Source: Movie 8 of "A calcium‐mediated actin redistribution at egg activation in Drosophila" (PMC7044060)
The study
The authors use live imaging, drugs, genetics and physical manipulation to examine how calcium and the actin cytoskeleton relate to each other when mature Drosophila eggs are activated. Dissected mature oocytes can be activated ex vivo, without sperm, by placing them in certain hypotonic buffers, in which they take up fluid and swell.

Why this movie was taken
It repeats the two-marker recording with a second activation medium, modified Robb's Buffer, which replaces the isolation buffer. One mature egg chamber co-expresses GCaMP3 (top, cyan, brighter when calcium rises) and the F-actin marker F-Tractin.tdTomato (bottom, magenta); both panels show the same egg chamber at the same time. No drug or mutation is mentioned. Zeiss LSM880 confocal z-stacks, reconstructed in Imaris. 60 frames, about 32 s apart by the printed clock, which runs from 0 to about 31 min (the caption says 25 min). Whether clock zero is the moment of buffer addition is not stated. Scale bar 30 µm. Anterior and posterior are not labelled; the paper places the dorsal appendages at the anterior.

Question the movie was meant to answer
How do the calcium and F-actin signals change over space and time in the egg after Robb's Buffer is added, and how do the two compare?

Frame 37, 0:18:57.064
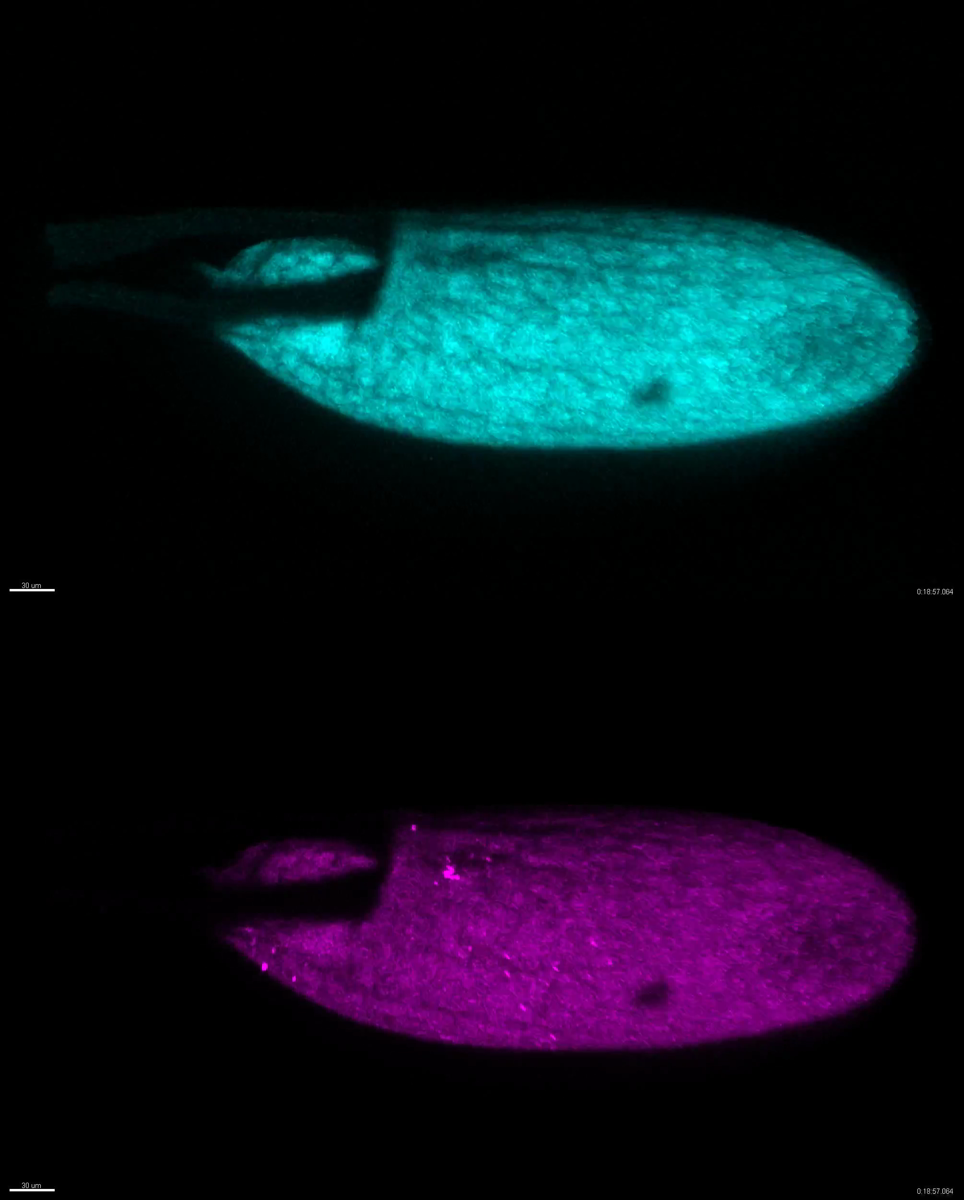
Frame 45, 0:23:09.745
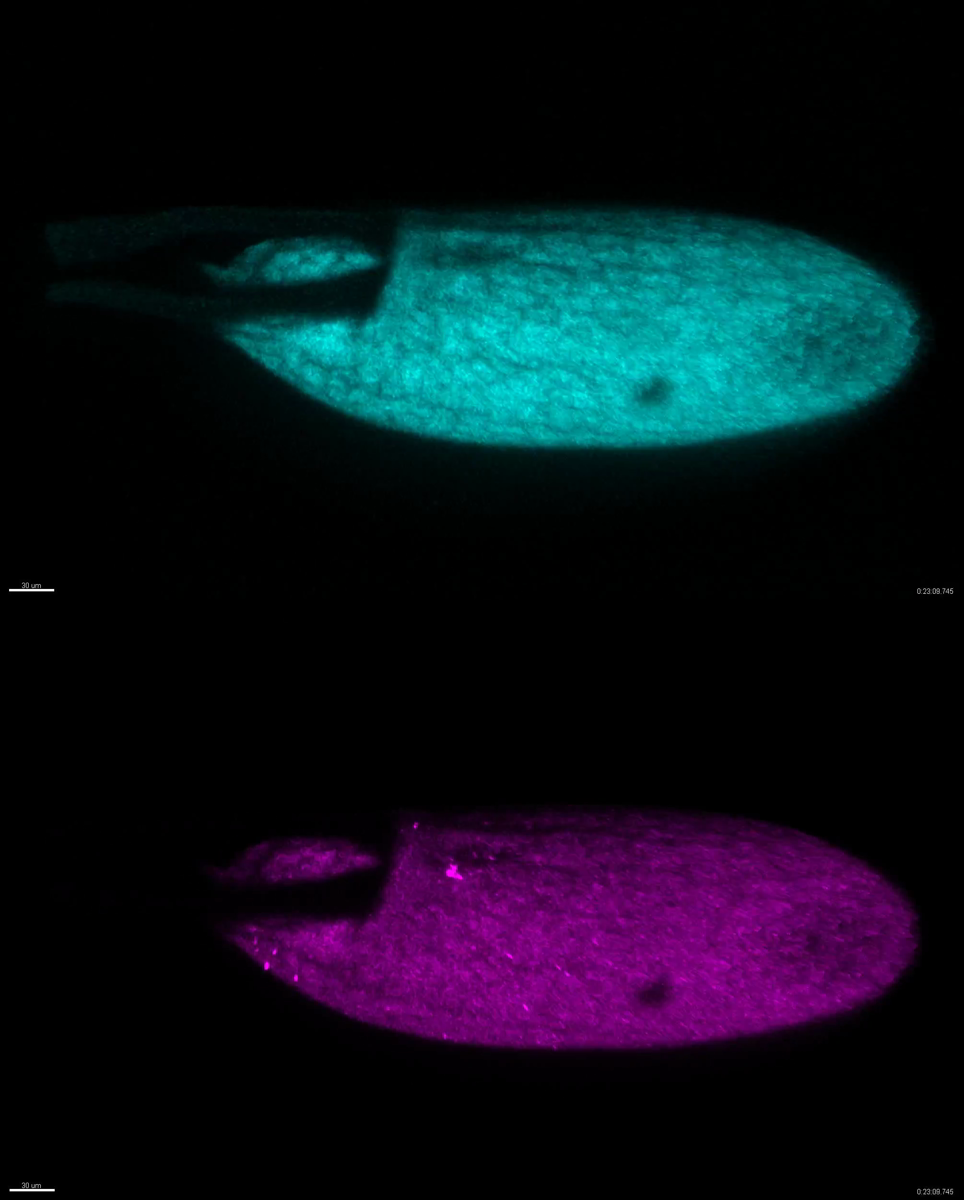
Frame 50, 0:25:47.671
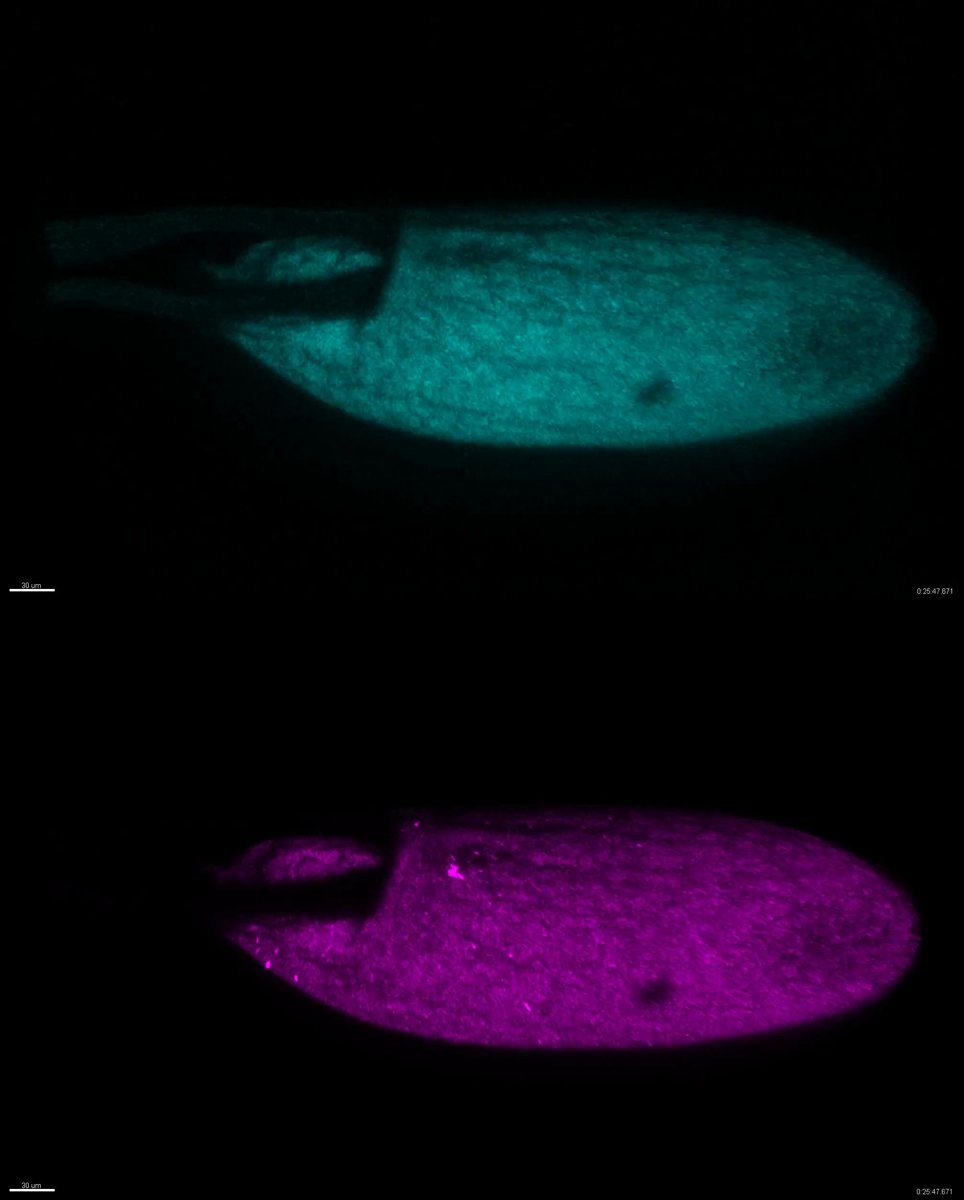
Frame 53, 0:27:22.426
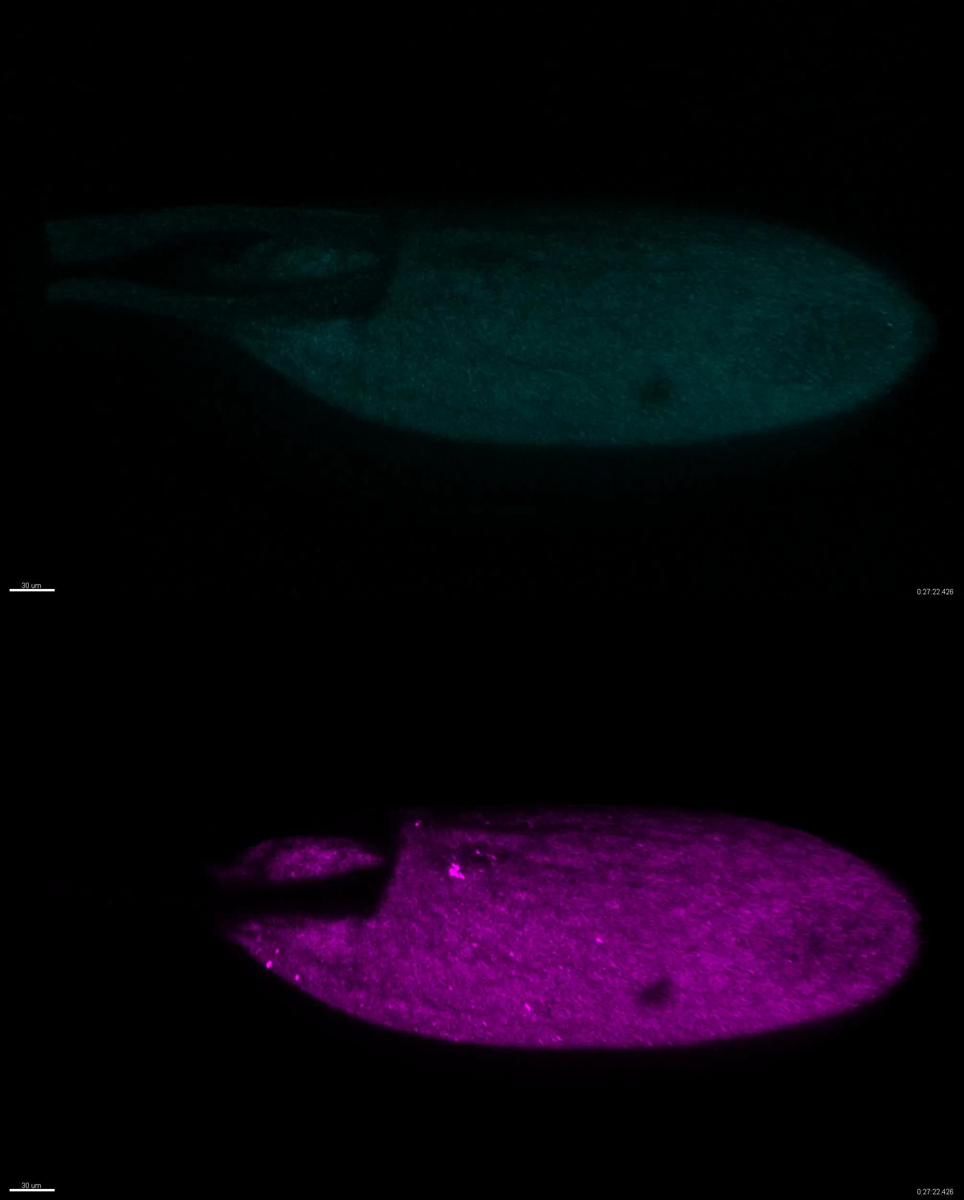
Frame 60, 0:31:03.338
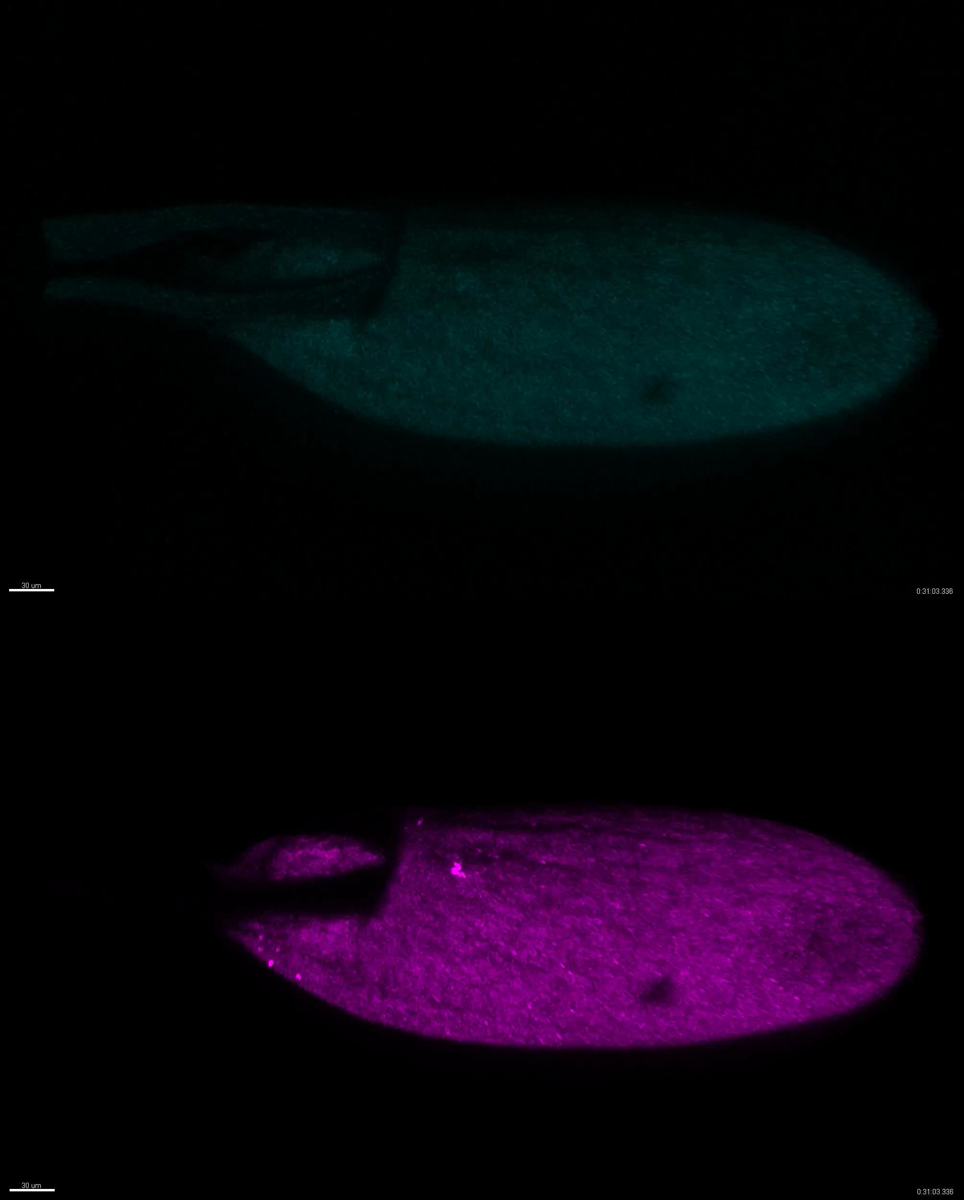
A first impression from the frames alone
Calcium ends in an abrupt recovery front from both ends, rather than a gradual fade. Seen: after several minutes of smooth decline, the posterior end is dark in frame 51 behind a fairly sharp boundary while the mid-egg is still bright. The whole egg is low by frame 53. The notes place the anterior tip's fall in frame 52, ahead of the band behind the appendages, and estimate the posterior recovery front at 3-4 µm/s, faster than either rise front. F-Tractin stays level, so shared focus or illumination loss is a poor explanation. Known: clearance by pumps alone normally gives a smooth decay. Inference: the plateau may be a self-sustaining (bistable) high-calcium state that collapses as a propagating off-switch once it falls below a threshold. Alternatives are sequential channel closure, or a phase wave with no signal passing between regions. A propagating shut-off is not described in the background. The anterior recovery front rests on essentially one image.

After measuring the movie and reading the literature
Egg calcium snaps off from both ends inward
In one activated fly egg, after some 20 minutes of raised calcium, the signal fades earlier at the two ends than in the band behind the dorsal appendages, and each region then drops to a flat floor within one or two images about half a minute apart, so a dark boundary moves inward from both ends.

When a fly egg activates, calcium sweeps across it, stays high for minutes and returns to rest. Published accounts concentrate on the rise; the question here is how the high state ends. First the limits: this is one egg, imaged every 32 s, with no second Robb's Buffer movie, and the tests that would show a travelling shut-off cannot be run.

In this egg the end has two stages. Calcium peaks around frames 31-40, then declines smoothly, earlier at both poles than in the band behind the dorsal appendages: the half-way level is passed at frame 47.0 at the posterior, 47.1 at the anterior tip and 50.2 in the band. Then each region falls abruptly. At x=640 the signal goes from 2.38 times its floor in frame 51 to 1.04 in frame 52, after steps of about 0.5. The last large step is about twice the one before, and the fall exceeds even an accelerating extrapolation at 22 of 23 positions. The posterior boundary moves 113 µm between frames 51 and 52, 3.6 µm/s, a single displacement. F-actin signal and eggshell stay level, so focus, light and display are poor explanations.

The first reader saw this correctly, and the anterior recovery is firmer than claimed. The propagating off-switch is an inference the data cannot settle. The order already exists in the smooth decline 70-100 s earlier, and across the egg's width, at fixed position along its length, early decline predicts late timing in 23 of 23 columns. That favours staggered local timing. Against it, the link is not significant once the axis trend is removed (rho 0.30, p=0.17), and in all three movies the off-sweep is faster than the on-sweep, so it is not a simple delayed copy.

Other movies limit the claim. In activation buffer calcium also recovers posterior first, as it rose; in distilled water both rise and fall are nearly simultaneous. Neither shows a clear snap: last-step ratios 0.86 and 1.1, against 1.96 here, although one water position reached 1.95. The snap is thus seen in 1 of 3 eggs, and medium, microscope and individual differ together.

The paper gives mean recovery times in activation buffer and pictures posterior-first fading in Figure 3a without comment; its Robb's Buffer figures stop before recovery. The nearest paper opened describes a slower return to basal. I found no report of an abrupt two-ended end, but two key papers were not in reach. Fast imaging of several Robb's Buffer eggs, with calcium buffered locally in mid-egg, would decide.

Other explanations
1. Propagating off-switch of a bistable high-calcium state (about 0.25). For: the drop starts from 1.6-2.4 times the floor, exceeds quadratic extrapolation at 22 of 23 positions, and the front is narrow. Against: one measurable displacement at 31.6 s sampling; nothing shows one region triggering the next; the order is already present beforehand; no snap in 2 of 2 other movies.
2. Non-linear reporter or saturated pump making a smooth fall look abrupt (about 0.15). For: near-straight declines with a corner at the floor in activation buffer and water; straight-line extrapolation also runs late there (median 0.5 and 1.2 frames, v. 2.0 here), so that test discriminates poorly. Against: no excess over quadratic extrapolation in activation buffer with the same reporter; a cooperative reporter should round the foot.
3. Imaging artefact as the whole cause (about 0.05). Against: red channel and eggshell steady; the boundary moves across two consecutive stacks. Stack timing may distort front shape, width and speed; lateral rims lead the midline slightly at x=560 and 740.
4. pH quenching of GCaMP3 (about 0.05): untested, no ratiometric reporter.

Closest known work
Nearest: PMC4400597 (opened by word search): same egg, activation buffer; a wave, a whole-cell high phase, then a 'slower recovery' starting 4'06" later and taking 5'33". Same: single delayed return to basal. Left as new: two-ended order in Robb's Buffer and a final snap, in one egg.
PMC8331238 (opened by word search): partial waves 'recover prematurely'; no recovery front found.
PMC7252351 (opened by word search): Plc21C and propagation; no matching recovery text.
PMC3364945 (opened by word search): model of how IP3-receptor release ends; a possible local mechanism, not an egg or a moving off-front.
PMC10655868 and PMC4227238 (opened by word search): worm and frog fertilisation; nothing matching.
Kaneuchi et al. 2015 and Hu & Wolfner 2019, the likeliest places for a Robb's Buffer recovery, were not found by search (the one id tried in a check was a guess), so not checked.

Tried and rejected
Focus or illumination loss: rejected. Clipping or duplicate frames: rejected. Whole-egg drop scanned through z: rejected as sole cause, because regions reach the floor over two to three stacks and the order precedes it. Smoothly accelerating decline: rejected in this egg by the quadratic test, which gave no excess in activation buffer and little in water. Single brightness threshold for collapse: not resolved; last values above floor run 0.12-0.36 of local peak, wider than one pre-snap step of about 0.12-0.15, so sampling alone may not explain it. Anterior front as a one-image artefact: rejected. Fixed on-to-off delay: rejected. Nine literature searches found no report of an off-front.

